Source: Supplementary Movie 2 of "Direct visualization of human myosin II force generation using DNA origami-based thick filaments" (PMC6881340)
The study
The authors build artificial thick filaments in vitro. A DNA origami rod is the backbone; 40 nm DNA linkers project from one side, and each can carry one recombinant human skeletal muscle myosin IIa head with its lever arm (subfragment-1, S1). These are combined with actin filaments, and the authors study how the heads move.

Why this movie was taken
It is one of the high-speed atomic force microscopy (AFM) recordings of S1 with actin and ATP. The sample lies sideways on a lipid bilayer on mica. ATP is released from caged ATP by light; its concentration is estimated at about 190 nM. There is no fluorescent marker: the colour scale shows AFM height, normally brighter for higher. Single panel, 66 × 81 nm, enlarged 10 times, so the visible blocks are the original pixels (about 3 nm each). 400 ms per frame, 4 frames. No clock, scale bar or labels; the legend does not say which bright band is actin and which is the DNA rod.

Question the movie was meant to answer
Does the shape or orientation of a myosin head relative to actin change from frame to frame in the presence of ATP, and if so, how?

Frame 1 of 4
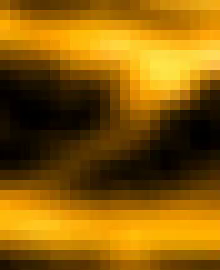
A single myosin IIa head appears to bridge an actin filament and the DNA origami rod that stands in for a thick-filament backbone. Each S1 has a motor domain that binds actin and ATP, and a lever arm that amplifies small changes at the active site; here a flexible DNA linker replaces the myosin tail. From other work, ATP releases the head from actin, hydrolysis re-primes the lever, and rebinding drives the stroke around the time phosphate leaves, followed by ADP release. Human IIa heads bind ATP on actin at about 1.7 per µM per second [PMC3779741], so at about 190 nM a nucleotide-free head should wait roughly 3 s. Attached states may therefore last across several 400 ms frames, while the stroke itself, taking milliseconds, would fall between or within them. The experiment asks whether the head changes shape or tilt while attached.

Now the head seems to be attached and leaning: a tall mass, 15–20 nm across at mid-height, merges with the upper filament and tilts roughly 20° from the perpendicular to it, running on into a much lower, thinner strand that slants to the lower one. The mass is probably the motor domain, making the upper filament actin and the lower one the rod; the strand would be the lever arm plus linker, whose junction is unresolved at 3 nm sampling. One image cannot reveal the nucleotide state or whether the lever is pre- or post-stroke.

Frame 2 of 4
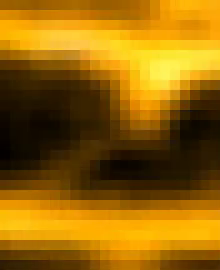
The myosin head appears to stay bound to the same site on actin while its stem swings more upright. The tallest point, probably the motor domain, keeps its place to within about 3 nm, but the lean drops from roughly 20° to roughly 10° from the perpendicular, and the raised mass reaches about 2–3 nm farther toward the rod. The mass has hardly changed width, so the clearer change is one of orientation rather than of a compact head becoming a thin one. The low strand is fainter in its middle and meets the rod near the same place, so the tether probably still holds.

A lever-arm rearrangement at the motor's base could do this, and the scale is right: swings of about 4 nm each have been reported for the same DNA rod system [PMC8269045]. Thermal bending of the neck and linker, or a nudge from the scanning tip, could look the same, and part of the extra reach may be height, since the whole scene reads slightly taller. With ATP so scarce, one continuous attachment is more likely than release and rebinding, although a fast cycle could be missed in 400 ms. A single altered image cannot establish a stroke; persistence would make a real conformational change more likely.

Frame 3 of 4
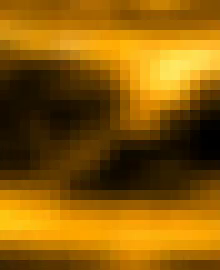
The myosin head swings back: the upright stance is lost, and the leaning posture of the first frame largely returns while the head remains on the same stretch of actin. The stem's middle shifts 2–2.5 nm along actin and its lean grows by about 5°, part of the extra reach toward the rod is lost, and the slanting strand stands out again as the head runs on into it. The upright, extended posture therefore lasted for only one image, which makes a transient or reversible change more likely than a lasting one. The rod-facing end of the head has barely moved, so the pivoting shows mostly in the stem and the motor end.

Motor, neck and tether now lie closer to one line, as they might if the lever had swung back to follow the linker, or the linker had been pulled straighter and wandered less under the tip. The change runs opposite to the previous one, so a reversed lever-arm swing would fit; so would thermal rocking of an attached head. The tallest point has moved only about 3 nm along actin, within possible drift, so this is not evidence of stepping. Without knowing actin's polarity or the bound nucleotide, the swing cannot be assigned to a power stroke or its reversal.

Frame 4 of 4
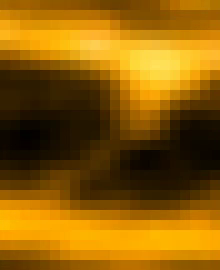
The myosin head probably stays bound to actin and rights itself again: most of last frame's lean is undone. The tallest part of the head has moved about 6 nm along actin and the middle of the stem about 2 nm, while the rod-facing end has hardly moved, so the mass pivots back to within about 10–15° of perpendicular. The extra reach toward the rod does not come back with the upright stance: through most of its height the mass is now about as long as in the first frame. The strand is fainter and its middle has shifted by several nanometres, but it still reaches the rod near the same place, so the tether appears to hold. The rod itself lies 1.5–2 nm farther from actin and looks broader, so some of the strand's change could come from the rod moving.

Across the four frames the head alternates: leaning, upright, leaning, upright, with the strand more distinct each time it leans. A lever switching reversibly between two orientations would look like this, as would thermal rocking on the flexible linker; a single lasting rearrangement would not. A small bump on actin beside the head also changed position, so filament or tip effects may contribute. Nothing shows a clear detachment or a step, and stroke direction remains undetermined.

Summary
Myosin turns ATP's chemical energy into movement by cycling on and off actin while its lever arm amplifies small changes in the motor domain. Here a flexible DNA linker ties one head to an origami rod. At about 190 nM ATP, the measured binding rate of human IIa heads on actin [PMC3779741] gives a wait of about 3 s, so this 1.2 s record probably, though not certainly, samples one attachment, mostly without nucleotide.

At 0 s the head appears bound to actin, presumed to be the upper filament, leaning about 20° from perpendicular, with a low strand running to the rod. By 0.4 s it stands about 10° closer to upright and reaches 2–3 nm farther toward the rod. At 0.8 s it has swung back most of the way toward its first posture, in line with a clearer strand, and by 1.2 s it is nearly upright again, without regaining the extra reach. The rod-facing end of the head hardly moves along the filaments, while the stem and motor end shift by about 2–6 nm. No detachment or clear step is visible.

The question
Partly. The head's orientation relative to actin changes back and forth while contact seems to persist: leaning, upright, leaning, upright. The shape changes less than the tilt; the extra length is largest in one frame and largely gone by the end. The movie's legend presents it as a reversed lever-arm swing, and the swing back between 0.4 and 0.8 s fits that description. In the companion movie, presented as a two-step lever-arm swing, a head with its strand on the same side first goes the other way, from leaning to more upright, by a similar angle. The shifts of about 2–6 nm also suit the two 4 nm steps reported for this DNA rod system [PMC8269045]. But thermal rocking, tip force and height noise are as large as the changes. The frames alone cannot identify a power stroke or its reversal: actin polarity and nucleotide state are unknown, motor and lever are unresolved, the filament assignment is inferred, and there is no ATP-free comparison. One head over four frames also cannot establish a typical behaviour.

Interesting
The tether may be slack. The visible strand spans roughly 30 nm, less than the 40 nm linker, and meets the rod near the same place throughout. A slack linker would barely load the head, letting it rock freely. The strand is more distinct in both leaning frames than in both upright ones, as if neck and linker move together. Confidence is moderate for the span and low for the coupling; shorter or stiffer linkers should reduce the tilting.

A raised spot on actin beside the head shifts about 12 nm away by frame 2, then about 6 nm back by frame 4. It could reflect filament twisting or rolling, actin distortion near the bound head, or scanning noise. Confidence is low; compare bare actin and actin with ATP-free heads, tracking the helical repeat at finer sampling.

A small protrusion on the rod's far side stays in place in frames 1–3 and is broader and less distinct in frame 4, when the rod also lies 1.5–2 nm farther from actin. It could be a folded linker, an unbound head or an origami irregularity, and the late change could be the rod rolling. Confidence is low; image rods without S1, and rods with labelled linker sites.

